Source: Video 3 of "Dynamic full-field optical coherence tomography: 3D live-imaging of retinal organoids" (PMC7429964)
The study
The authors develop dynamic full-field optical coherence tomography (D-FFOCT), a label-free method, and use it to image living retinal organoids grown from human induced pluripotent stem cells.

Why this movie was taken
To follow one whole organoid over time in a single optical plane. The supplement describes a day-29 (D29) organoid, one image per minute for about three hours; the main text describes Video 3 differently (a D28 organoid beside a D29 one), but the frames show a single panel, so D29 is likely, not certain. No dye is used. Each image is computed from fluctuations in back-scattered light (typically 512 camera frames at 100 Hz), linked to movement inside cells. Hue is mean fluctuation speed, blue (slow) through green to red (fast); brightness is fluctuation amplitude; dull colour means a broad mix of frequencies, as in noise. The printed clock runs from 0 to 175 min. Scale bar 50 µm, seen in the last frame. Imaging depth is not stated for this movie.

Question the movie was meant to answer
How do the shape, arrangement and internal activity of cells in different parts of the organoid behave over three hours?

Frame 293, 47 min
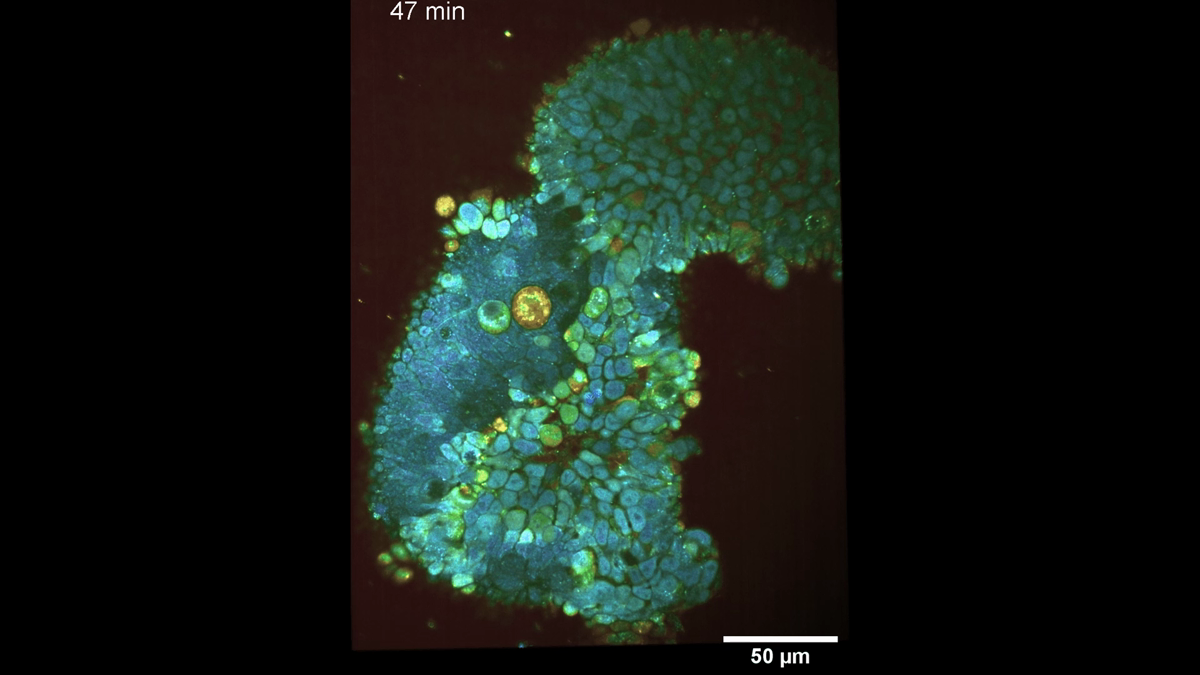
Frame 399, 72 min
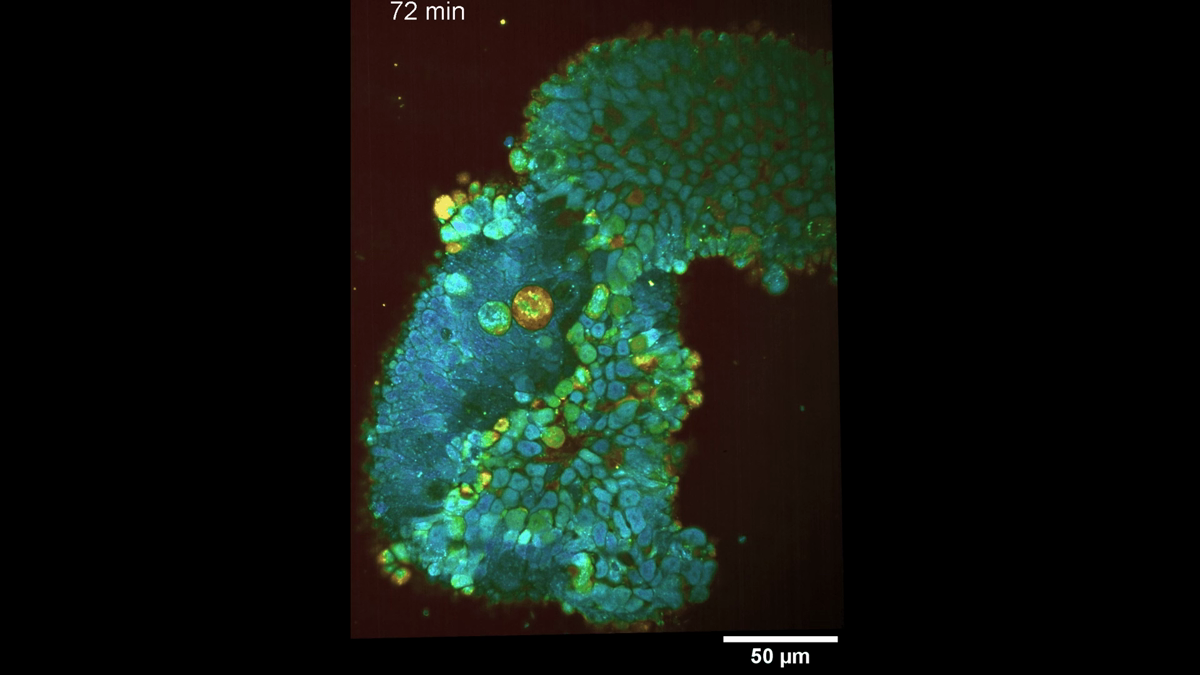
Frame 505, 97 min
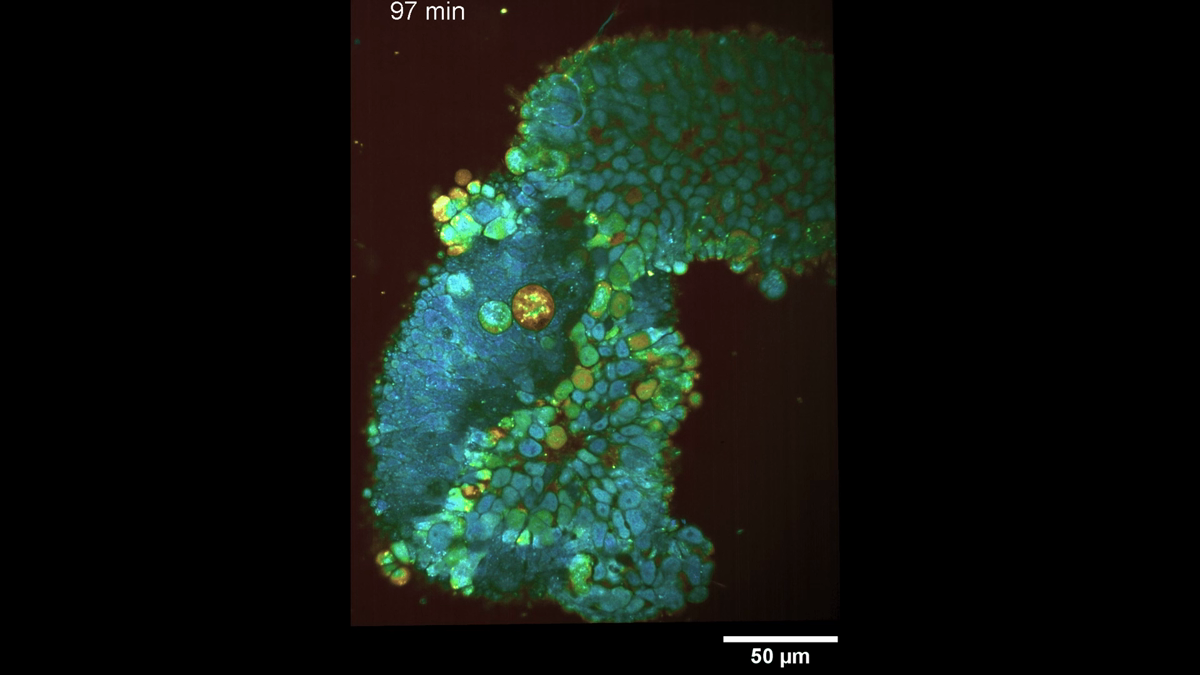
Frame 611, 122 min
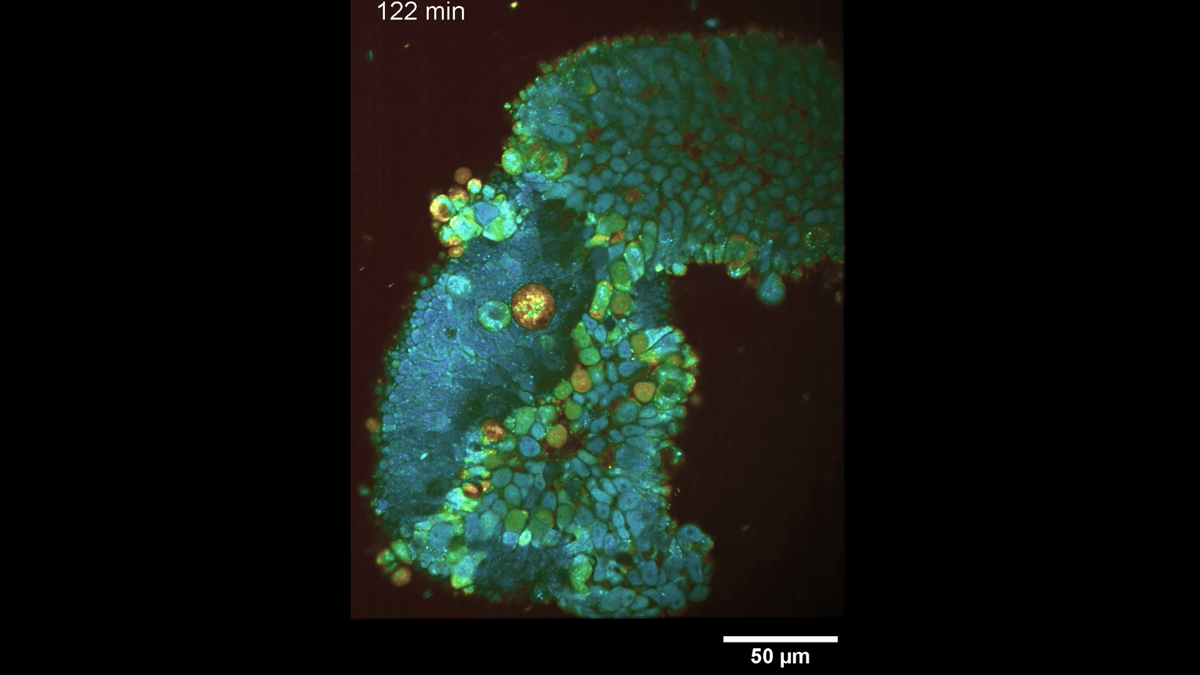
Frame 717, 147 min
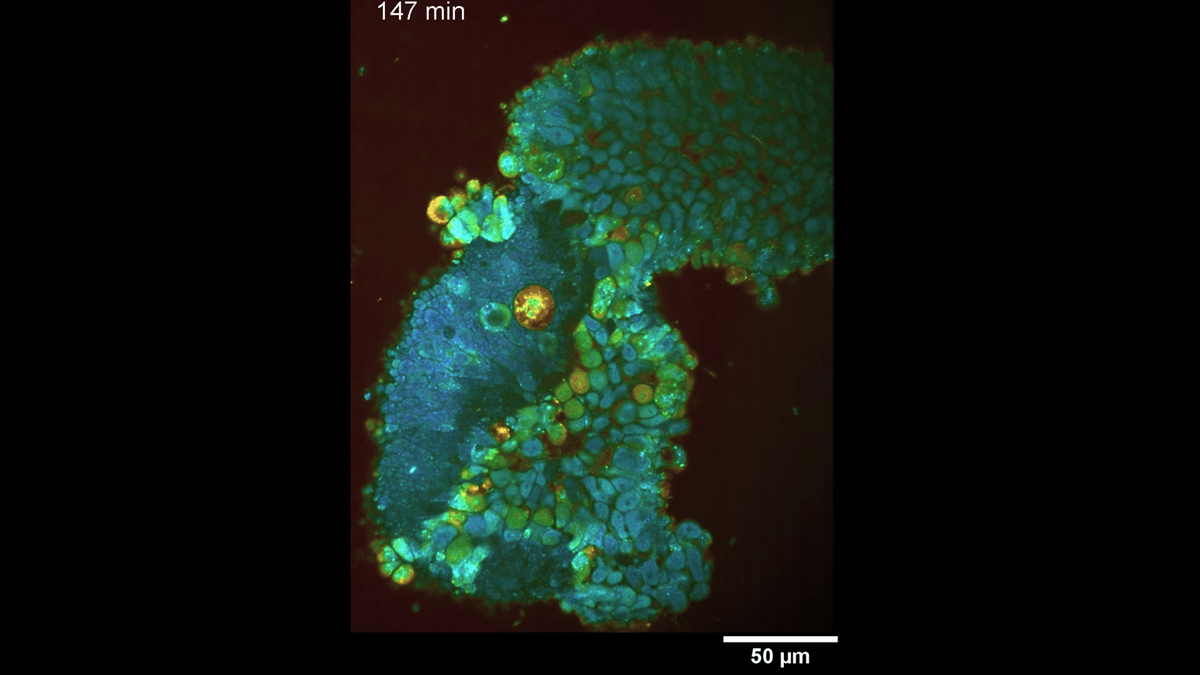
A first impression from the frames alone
A quiet core is lost and regained while the cell's outline stays about the same width. Seen: the slower body has a quiet core to about 47 min, fills with granules by about 96, and clears from about 105 to 140, while its outline stays near 13-14 µm by eye. The junction body's dark core follows a different schedule: present about 106, lost about 130, returning from about 140. Inference: one steady drift through a single fixed core should not give core, no core, core again. That would need two cores stacked in depth, a reversal of the drift, or a real change such as a vacuole emptying and refilling or organelles invading and leaving a nuclear region. A reversal should bring back the early neighbourhood, yet the notes describe cell patterns being largely replaced. The different timing of the two cores also fits poorly with one rigid shift, although tissue can deform locally and the cores may lie at different depths.

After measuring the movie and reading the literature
Cell's quiet core vanishes, then reappears
In one optical slice of a living retinal organoid, one round cell loses and then regains its quiet centre while its outline changes by only about a tenth, but the slice itself was moving through the tissue, so the cell may have lost nothing.

What cannot be tested comes first: there is no depth stack or dye for this cell, so the movie cannot tell a core that left the plane from one that ceased to exist.

What is seen, in one body of one securely measured: a round cell about 14 µm wide, in the weakly fluctuating band, has a quiet patch for the first hour. Granules then spread across the patch, and from about 115 min a quiet centre opens again. Centre brightness relative to the rim runs from about 0.6, to 0.77-0.88, to about 0.5, while the outline narrows by about 9%. The fast neighbour shows no such cycle by eye. The junction body follows another timetable, less securely measured.

The optical plane was moving. The authors report axial drift of about 5 µm per hour, corrected intermittently, and the surrounding tissue changes pattern throughout. The core is lost as the adjacent band changes fast. The reader named a return of the early pattern as the refuting sign. It is partly there: the upper-left and upper sides return between 110 and 155 min, and three left-hand sectors move back toward the 50-min view just as the core reopens at 110-120 min; below and right-below do not. The constant outline is weaker evidence than it looks, because in two of three clear ring bodies of a sister organoid's depth stack the section goes from granular to cored within one or two micrometres near full width. All three have a single core, which speaks against two stacked ones.

Some results resist plane movement alone. At 80 min, six of six surrounding sectors resemble the 40-min view at least as well as at 140 min, yet the cell is filled at 80 and cored at 40 and 140. With 50 min as reference it is five of six. The filled profile is wider than the later cored one, and the first core wanders within the cell. An off-centre core that shifted, or a cell that turned, within a moving plane would fit. That is inference, at about 42%, level with plane movement alone at about 42%; true loss and renewal is about 11%.

Neither the text read nor Figs 2 and 3 describe the event; the picture of Supplementary Fig. 2 was not seen. The nearest later paper I opened, PMC10539404, reports mitosis and dying cells but no such cycle in the passages read. The one comparable time-lapse body, in Video 2, lost its core once without return. One cell's cycle is confirmed; its cause is not.

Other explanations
1. Plane drift or tilt alone: about 42%. For: documented drift; partial reversal on the left and upper sides; in the depth control, 2 of 3 clear ring bodies go from filled to cored within 1-2 µm near full width (ring 712,215: 0.77 at 11.0 µm, next plane 0.57 at 11.2; ring 512,287: 0.86 to 0.69 at 10.1 µm). A constant outline therefore does not exclude a small depth shift. Against: the 80 versus 140 min comparison and the size order.
2. Two stacked cores: about 3%. For: the two quiet patches differ in position and darkness. Against: 3 of 3 clear ring bodies show one core through depth; a fourth candidate could not be measured.
3. True loss and renewal of a compartment (vacuole emptying and refilling, or granules entering and leaving a nuclear region): about 11%. For: gradual encroachment and clearing; different timing in the junction body (low confidence). Against: no dye or z-stack; both transitions coincide with changes in surrounding texture.
4. Division with envelope breakdown and re-formation: about 2%. Filled phase near an hour, no daughters seen.
5. Display scaling or duplicate frames: rejected. The measure is a ratio within one body, persists over tens of distinct images, and the neighbour does not follow by eye.

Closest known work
Nearest: PMC7429964 (source, opened in passages and figures). Same: quiet inflated nucleus in a putative dying cell, and the axial drift that can explain the effect. Differs: static, no cycle. What is left as new is only the description of 1 body's cycle, with unproven cause.
PMC10539404 (opened, passages): same method and organoid type; one progenitor's mitosis over 16 min as a large round cell, and speckled saturated yellow cells as dying. No core cycle in the passages read.
PMC9187748 (opened, passages): dying RPE cells become faster with condensed nuclei, dead ones go dark; monolayer, no reversible core in the passages read.
PMC12384366 (opened, passages): static FF-OCT of HeLa apoptosis and necrosis; notes intermittent visibility of nuclear boundaries. No refilling core in the passages read.
PMC3118192 and PMC8261248 (not opened; search abstracts only): fluid vacuoles in methuosis; no reversible single core in those abstracts.

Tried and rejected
Fast-neighbour diameter: fit jumps between two edges, not used. 'Above' texture window: its return at 133 min was partly a bright cell entering and leaving, so that cell was masked in checks. Depth tracking from texture: upper bound only. Junction dark-fraction curve: hull unstable, timing only. Tilewise test: a return at 125-145 versus 90-105 min of more than 0.1 in 3 of 16 near tiles and 2 of 49 far tiles, so the reversal is local. In the same test the left band returned toward its early pattern at 77-83 min while the body stayed filled (centre/rim 0.78-0.82), a point against plane movement, though the tiles below showed no such return. 'Artefact' under novelty means that movement of the optical plane is judged to cause, or help cause, most of the effect (about 84% across the two leading readings); the pixels are real and the cause is not proven.

